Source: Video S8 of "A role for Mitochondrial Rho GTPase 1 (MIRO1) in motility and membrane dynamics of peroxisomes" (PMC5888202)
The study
The authors study how peroxisomes are moved and shaped in mammalian cells, using live imaging, automated tracking and modelling. MIRO1 is known to link microtubule motors to mitochondria. They express a Myc-tagged MIRO1 whose membrane anchor was swapped so that it goes only to peroxisomes (Myc-MIRO1Pex), in control and patient skin fibroblasts.

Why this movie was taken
It is the Myc-MIRO1Pex condition in human skin fibroblasts deficient in PEX14, a part of the machinery that imports proteins into peroxisomes; a separate movie shows these cells without Myc-MIRO1Pex. Green is EGFP-ACBD5TMD-T, which labels the peroxisomal membrane and is used because matrix import is defective in these cells. Myc-MIRO1Pex itself is not visible. Single panel, spinning disk microscope, 37°C, 60× objective. Methods: stacks of 9 planes (0.5 µm, 100 ms exposure per plane) taken continuously; 125 frames, played at 10× real speed. The exact frame interval is not stated and no clock is printed. Scale bar 20 µm.

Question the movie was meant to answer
How are peroxisomes of different sizes distributed in this cell, and how does each behave over time?

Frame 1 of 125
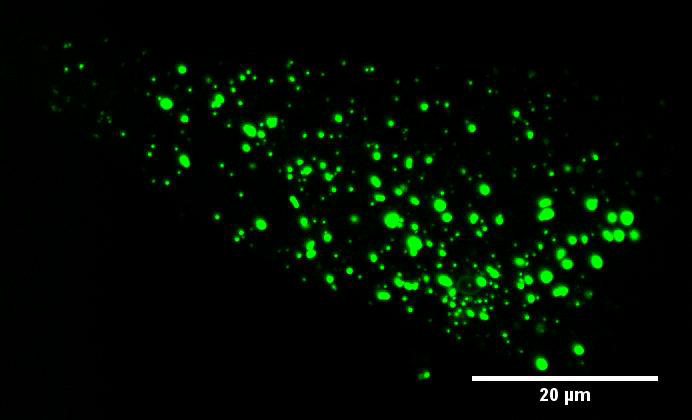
The cell is a PEX14-deficient skin fibroblast, in which peroxisomes persist as membrane shells that cannot import their enzymes properly. PEX14 is part of the docking site through which the PEX5 receptor delivers matrix proteins. Membrane proteins use a separate PEX19/PEX3 route, so the ACBD5 tail-anchored reporter can still mark these organelles. In mammalian cells generally, kinesin and dynein carry a minority of peroxisomes along microtubules, while most only jiggle. The unseen Myc-MIRO1Pex should add motor-adaptor capacity at their membrane, testing whether pulling forces redistribute or deform peroxisomes, and whether size matters.

At the start, the population is strikingly mixed: many small puncta, near the resolution limit, lie among round or oval bodies of about 1–1.5 µm, though saturated signal probably inflates the largest. The large bodies occupy the broad cell body, some grouped toward one side, whereas the tapering far end holds mainly small, faint peroxisomes. Small ones also crowd a central patch, probably perinuclear, beside a faint ring of uncertain identity. Several large bodies touch each other or carry small buds or neighbours, which a still cannot distinguish. Long tubules are not evident, and motility cannot yet be judged.

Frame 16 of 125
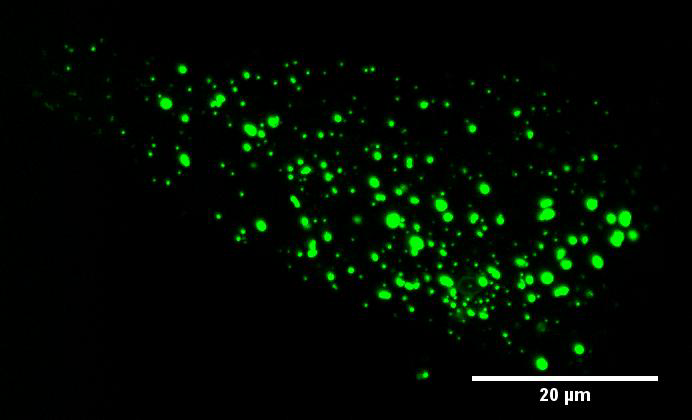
The motors make a long directed run within the first few frames. A small peroxisome leaves the edge of the central patch, dashes along the nearby cell margin toward the tapering side, then stops and stays there. It covers about 10 µm in four frames, at least 3.6 s from the exposure times. Only a motor on a microtubule would carry it so far so straight; the apparent 3 µm/s is an upper limit, because the true frame interval may be longer. Travel away from the presumed cell centre suggests kinesin, perhaps recruited by MIRO1Pex. The organelle looks stretched to about 1.3 µm only while moving, so the streak is probably motion during stack acquisition.

Nearly every large body meanwhile stays within a fraction of its own diameter over 14 s or more, so size and mobility already seem to separate. In the tapering end the faint small peroxisomes change arrangement from frame to frame, too quickly to follow individually, while most of those in the central patch stay clustered.

The exception among the large bodies is at the broad end: two neighbours draw together, then pivot from side by side to nearly stacked. Unequal motor pulls or a tether could do this. Their outlines now overlap, but projection and saturation can produce that, and mature mammalian peroxisomes are not generally thought to fuse.

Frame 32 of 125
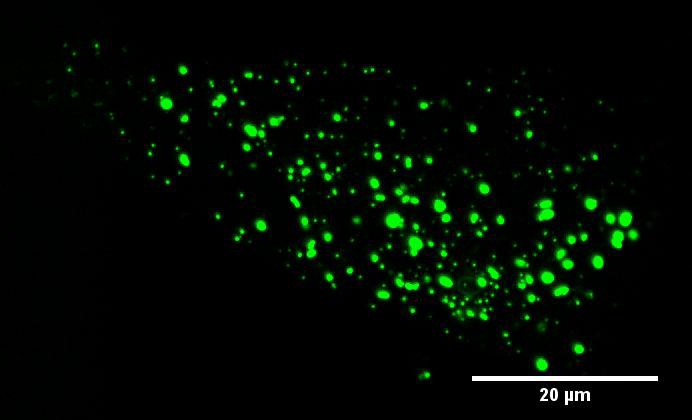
A motor now carries a mid-sized peroxisome right across the middle of the cell, showing that long-range pulling is not limited to the smallest organelles. The peroxisome lying against an oval body at the edge of the central patch leaves early in the interval. It is then seen at successive points past the two largest mid-cell bodies, hidden briefly behind or in front of each, and ends wedged between two neighbours that barely move. The route is about 13 µm in roughly 11 s, a mean near 1.2 µm/s at most, which fits kinesin or dynein on a microtubule and rules out diffusion. Where it is dimmed or hidden its identity is inferred, but the brightness lost at the start matches what later emerges. Its path leads away from the presumed cell centre, so kinesin is the likelier motor. It passes the large bodies without dragging them along; drag, crowding or tethers probably hold those in place.

At the broad end the stacked pair again shows two lobes, which weakens the idea that those bodies fused. Toward the tapering side, one large peroxisome gains a lateral projection that at first reads as a small loop of membrane with a dimmer centre, then as a short arm. It could be a curled tubule or a small membrane compartment; no long tubule follows. The tapering end still holds only small, faint, shifting peroxisomes.

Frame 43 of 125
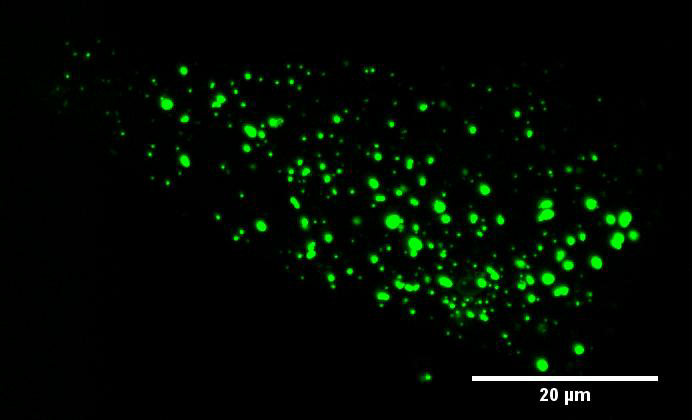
The mid-sized runner leaves the two neighbours it had reached and goes on, so its motors pull it in more than one leg. It edges past one neighbour, then covers a further 3 µm or so in about 5 s, with an apparent peak just over 1 µm/s. That speed fits kinesin or dynein on a microtubule, possibly recruited by MIRO1Pex. It looks elongated on the way, about 1.4 by 0.9 µm at its farthest point, where it stalls close to another mid-sized peroxisome. It then drifts back by about 0.8 µm before the interval ends. Motor engagement therefore seems to lapse there; opposing motors or a tether pulling it back could explain the reversal.

The neighbours it leaves barely move, and the largest bodies beside the route hold position, so force or freedom to move is unevenly shared. Faint small peroxisomes still rearrange at the tapering end. The lateral projection noted earlier persists without lengthening into a tubule.

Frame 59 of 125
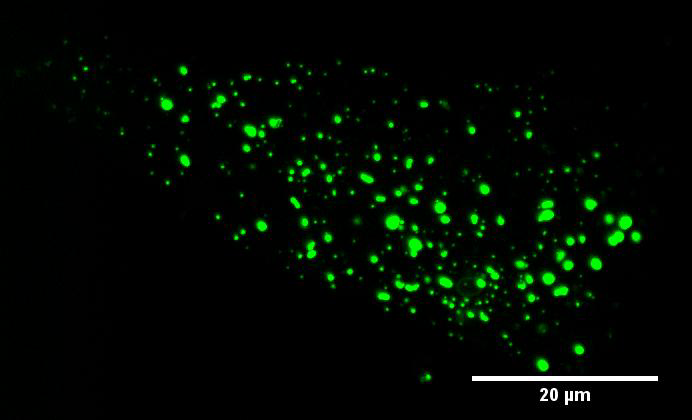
Motor pulling on another mid-sized peroxisome probably now deforms it as well as moving it. For the first two thirds of this interval (at least 14 s, from exposure times) this mid-cell organelle is slightly oval and nearly still. In the last few frames it shifts about 0.8 µm toward the tapering side and lengthens along its direction of travel, from about 1.5 to 1.8 µm, while becoming slightly narrower. That is what force applied at one end, against drag or a tether at the other, would produce; a tilt into the focal plane could give a similar outline.

The earlier runner meanwhile keeps backing up, nearly 1 µm further, and comes to rest beside the neighbours it had left. Its outward gain is thus partly cancelled, as opposed motors or an elastic tether would do.

At the broad end, the touching pair swings early from stacked to oblique, then holds. A large neighbour briefly draws out into a teardrop pointing at it, then rounds up without merging, so contacts here look dynamic and reversible, with no evidence of fusion. Large peroxisomes elsewhere stay put, and the lateral projection still has not lengthened. In the tapering end, small faint peroxisomes keep rearranging, without a clear net direction.

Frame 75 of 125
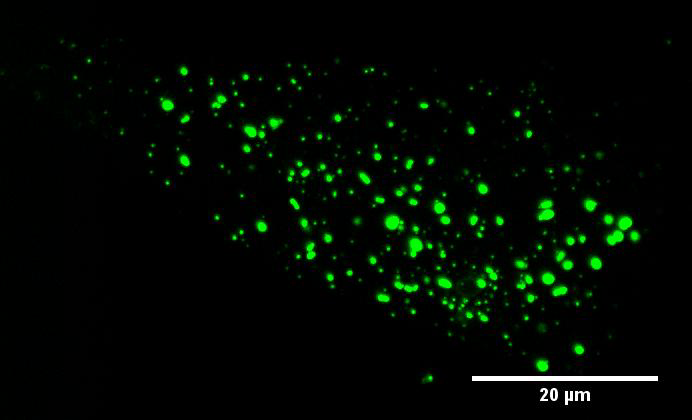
The system settles into a quieter phase, which shows how intermittent the pulling is: over another 14 s or more, no large or mid-sized peroxisome makes a clear run. The mid-cell peroxisome that had just shifted and lengthened stays within about 0.3 µm of its new position and remains elongated, about 1.8 by 1.0 µm. Its long axis tilts progressively by some 15°. Because it is now almost still, movement during acquisition cannot account for its length. Uneven pulls, or a tether holding one end, could turn and stretch it; a membrane that relaxes slowly would also keep the shape. The earlier runner rests where it backed up to.

The touching bodies at the broad end and the stacked pair near them keep their arrangement, and the buds and lateral projection neither detach nor lengthen. If MIRO1Pex adds force here, it is not enough over this time to draw tubules from these bodies.

Small peroxisomes still reshuffle along the cell margin and in the tapering end, but without net accumulation toward the tip, so steady outward transport remains unproven.

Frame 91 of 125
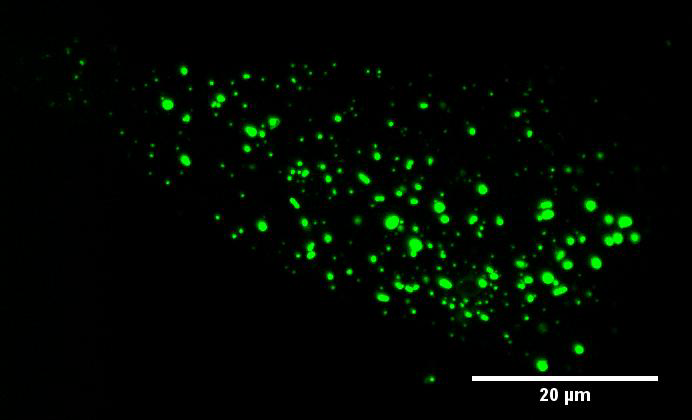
Contacts between peroxisomes start to loosen in this interval, which argues that neighbours can touch for a long time without merging. At the broad end, the close pair swings from oblique toward side by side, and the notch between the two bodies deepens, though their outlines still meet at the end. This strengthens the earlier view that they were tethered or merely adjacent rather than fused. The slow, small movement suggests weak or opposing pulls rather than a motor-driven run.

Nearby, an elongated peroxisome shows a peak on the side facing a large round neighbour for a single frame. In the next frame the peak has gone and a small peroxisome sits against the round neighbour, then settles between the two and stays. It looks like a handover from one body to the other: a docked small peroxisome moving across, or a bud that pinched off; projection prevents a choice. On the lower body of the stacked pair, a lobe carried from the start narrows at its neck into a distinct bud, with the same ambiguity.

Other large bodies hold position. Small, faint peroxisomes keep rearranging in the tapering end, so the size split in mobility persists.

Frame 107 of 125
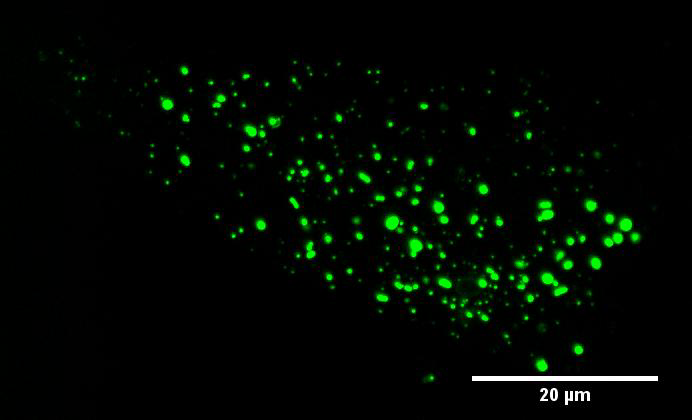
Another mid-sized peroxisome makes a directed run, confirming that pulling comes in bursts and is selective. In the mid-cell, an organelle below the largest round bodies heads diagonally toward the tapering side. It covers almost 3 µm in the first half of the interval, then nearly stops and holds its new position. Its mean speed is at most about 0.4 µm/s, judged from exposure times. That is slower than the earlier runs, but the steady direction still favours a microtubule motor over diffusion. MIRO1Pex may recruit the motor, although this movie alone cannot show that. Halting could mean motor release, a load or a tether. The peroxisome stays compact, so transport does not require visible stretching.

In the last few frames a smaller peroxisome emerges from beside a mid-sized one near the central patch and heads inward across the gap toward another group, about 1 µm so far. It may have been docked there or have budded off. Pulling therefore acts in both directions.

The larger bodies beside the first runner barely move. At the broad end, a gap now opens between the paired bodies, which supports reversible contact. The punctum between the elongated peroxisome and its round neighbour persists without being carried away. Small peroxisomes keep reshuffling at the tapering end.

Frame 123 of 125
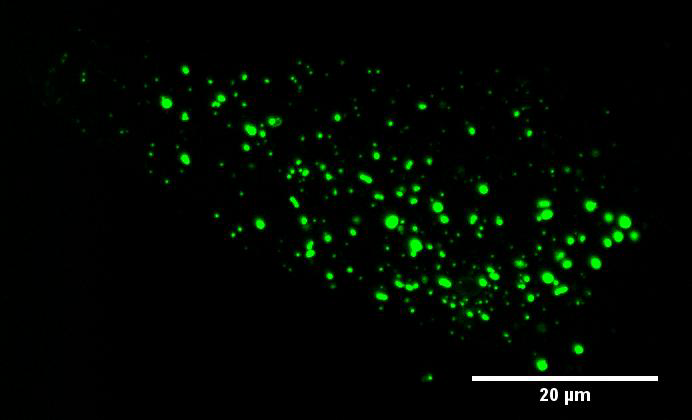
The cell ends the recording in a quieter phase, with only short transport steps. Early on, the small peroxisome that had just left one mid-sized body finishes crossing, another 1 µm or so, and docks against a group at the edge of the central patch. It stays there, no longer separately resolved. The whole crossing runs at about 0.2 µm/s, which weak or opposed motors could drive; contact may then hold it, and there is no sign that it fuses.

The mid-sized mid-cell peroxisome that ran and halted just before creeps a further 0.8 µm toward the tapering side over at least 14 s, staying compact. That is far slower than the fastest runs and could reflect weak motor pulling, or drag from something tethered to it.

The large bodies beside it stay put, and the broad-end pair's gap widens further. The buds, lateral projection and docked punctum neither detach nor grow. Small, faint peroxisomes still rearrange in the tapering end without accumulating at the tip.

Across the movie, then, small peroxisomes reach the periphery and move most, mid-sized ones run occasionally, and large ones mostly pivot in place. Size-dependent drag or tethering would explain this, but MIRO1Pex's contribution cannot be read from this movie alone.

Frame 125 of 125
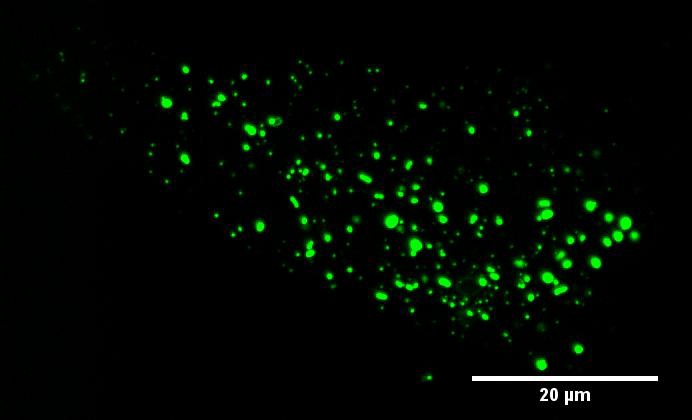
The peroxisome population is essentially unchanged over the last two frames, about 2 s judged from exposure times, so this is still the quiet phase. The exception is the mid-sized mid-cell peroxisome that was creeping before. It advances another 0.4 µm or so toward the tapering side, mostly in the final step, and stays compact. Repeated movement in one direction favours intermittent motor pulling against a load over random jiggling, though so short a step cannot prove it.

The large bodies around it and at the broad end keep their places, and touching pairs and buds stay as they were. Toward the tapering side, the lateral projection on one body still reads as a hollow loop, as it did when it first appeared. It is now plainer, with a dim centre beside a compact bright body, partly because bleaching has reduced the saturation that hid it. A closed membrane compartment or a curled tubule would look like this; a straight motor-drawn tubule would not. Faint small peroxisomes continue to rearrange at the tapering end, so the size split in mobility lasts to the end.

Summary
In this PEX14-deficient fibroblast, peroxisomes persist as membrane-bounded organelles, and the ACBD5-tail reporter shows them as small puncta mixed with bodies of about 1–1.5 µm or slightly more. Times are minimum estimates from exposures (about 0.9 s per frame, roughly 110 s in all), so speeds are upper limits. Throughout, large peroxisomes mostly hold position or pivot, while faint small ones rearrange in the tapering end. A few peroxisomes run in bursts. A small one dashes about 10 µm along the cell margin from the central patch (about 5–8 s). A mid-sized one leaves the same patch and covers about 13 µm past the largest bodies at about 1.2 µm/s (17–28 s), goes 3 µm further by about 34 s, then backs up about 1.6 µm. Another shifts 0.8 µm and elongates (about 47–52 s). A third mid-sized one travels almost 3 µm (about 81–89 s), then creeps onward to the end, while a small one crosses 2 µm inward and docks (about 91–100 s). At the broad end, a touching pair pivots from side by side to stacked by about 28 s, swings back, and is separated by about 95 s. Brief motor pulling against drag or tethers would explain this pattern. MIRO1Pex probably adds motor force, but it is unseen here.

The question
The movie answers it largely. Large peroxisomes occupy the broad cell body, with scattered ones toward the taper (frames 1, 125). The far tip holds only small, faint peroxisomes, and small ones also crowd a central, probably perinuclear patch. Large bodies scarcely change place across frames 1–125. Mid-sized ones occasionally run (20–39, 91–100), as do small ones (6–10, 102–112), and small ones keep rearranging at the tip. After ten frames, about 29% of the faintest peroxisomes counted have no counterpart within 0.35 µm, against 5% of the brightest; detection flicker contributes to the first figure. Size and mobility therefore separate, although most small peroxisomes in the central patch stay clustered. The tip's share of the signal does not rise, so there is no sign of net accumulation during the movie. In the companion control without Myc-MIRO1Pex (Video S7), the same measure gives about 12% for faint and 6% for bright peroxisomes. That fits MIRO1Pex mainly mobilising the smaller ones, but it compares one cell with one cell, with more bleaching in the control, and does not prove cause.

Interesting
1. A large peroxisome toward the taper carries a lateral projection that reads as a hollow loop when it appears (frames 20–22), and again, most plainly, by frames 107–125. It could be a curled membrane tubule or a membrane compartment. The loop is fairly certain, its nature is not. Super-resolution imaging or correlative electron microscopy would tell.

2. The broad-end pair is just resolved at the start, stays overlapped for over a minute, then separates (frames 1, 32, 75, 107, 123). This suggests reversible tethering or mere adjacency without fusion. Separation is clear, a tether is a guess. Photoactivating one partner would test membrane exchange; depolymerising microtubules would test pulling.

3. The mid-sized peroxisome that elongated near frame 59 stays about 1.75 µm long through frames 75–125, while nearly still. Motion during acquisition therefore cannot explain its shape. It may be under sustained tension or have a membrane slow to relax. Confidence is moderate, because it already looked oval in frame 1 and may simply have rotated. Faster volumetric imaging, with acute motor inhibition, would separate these.

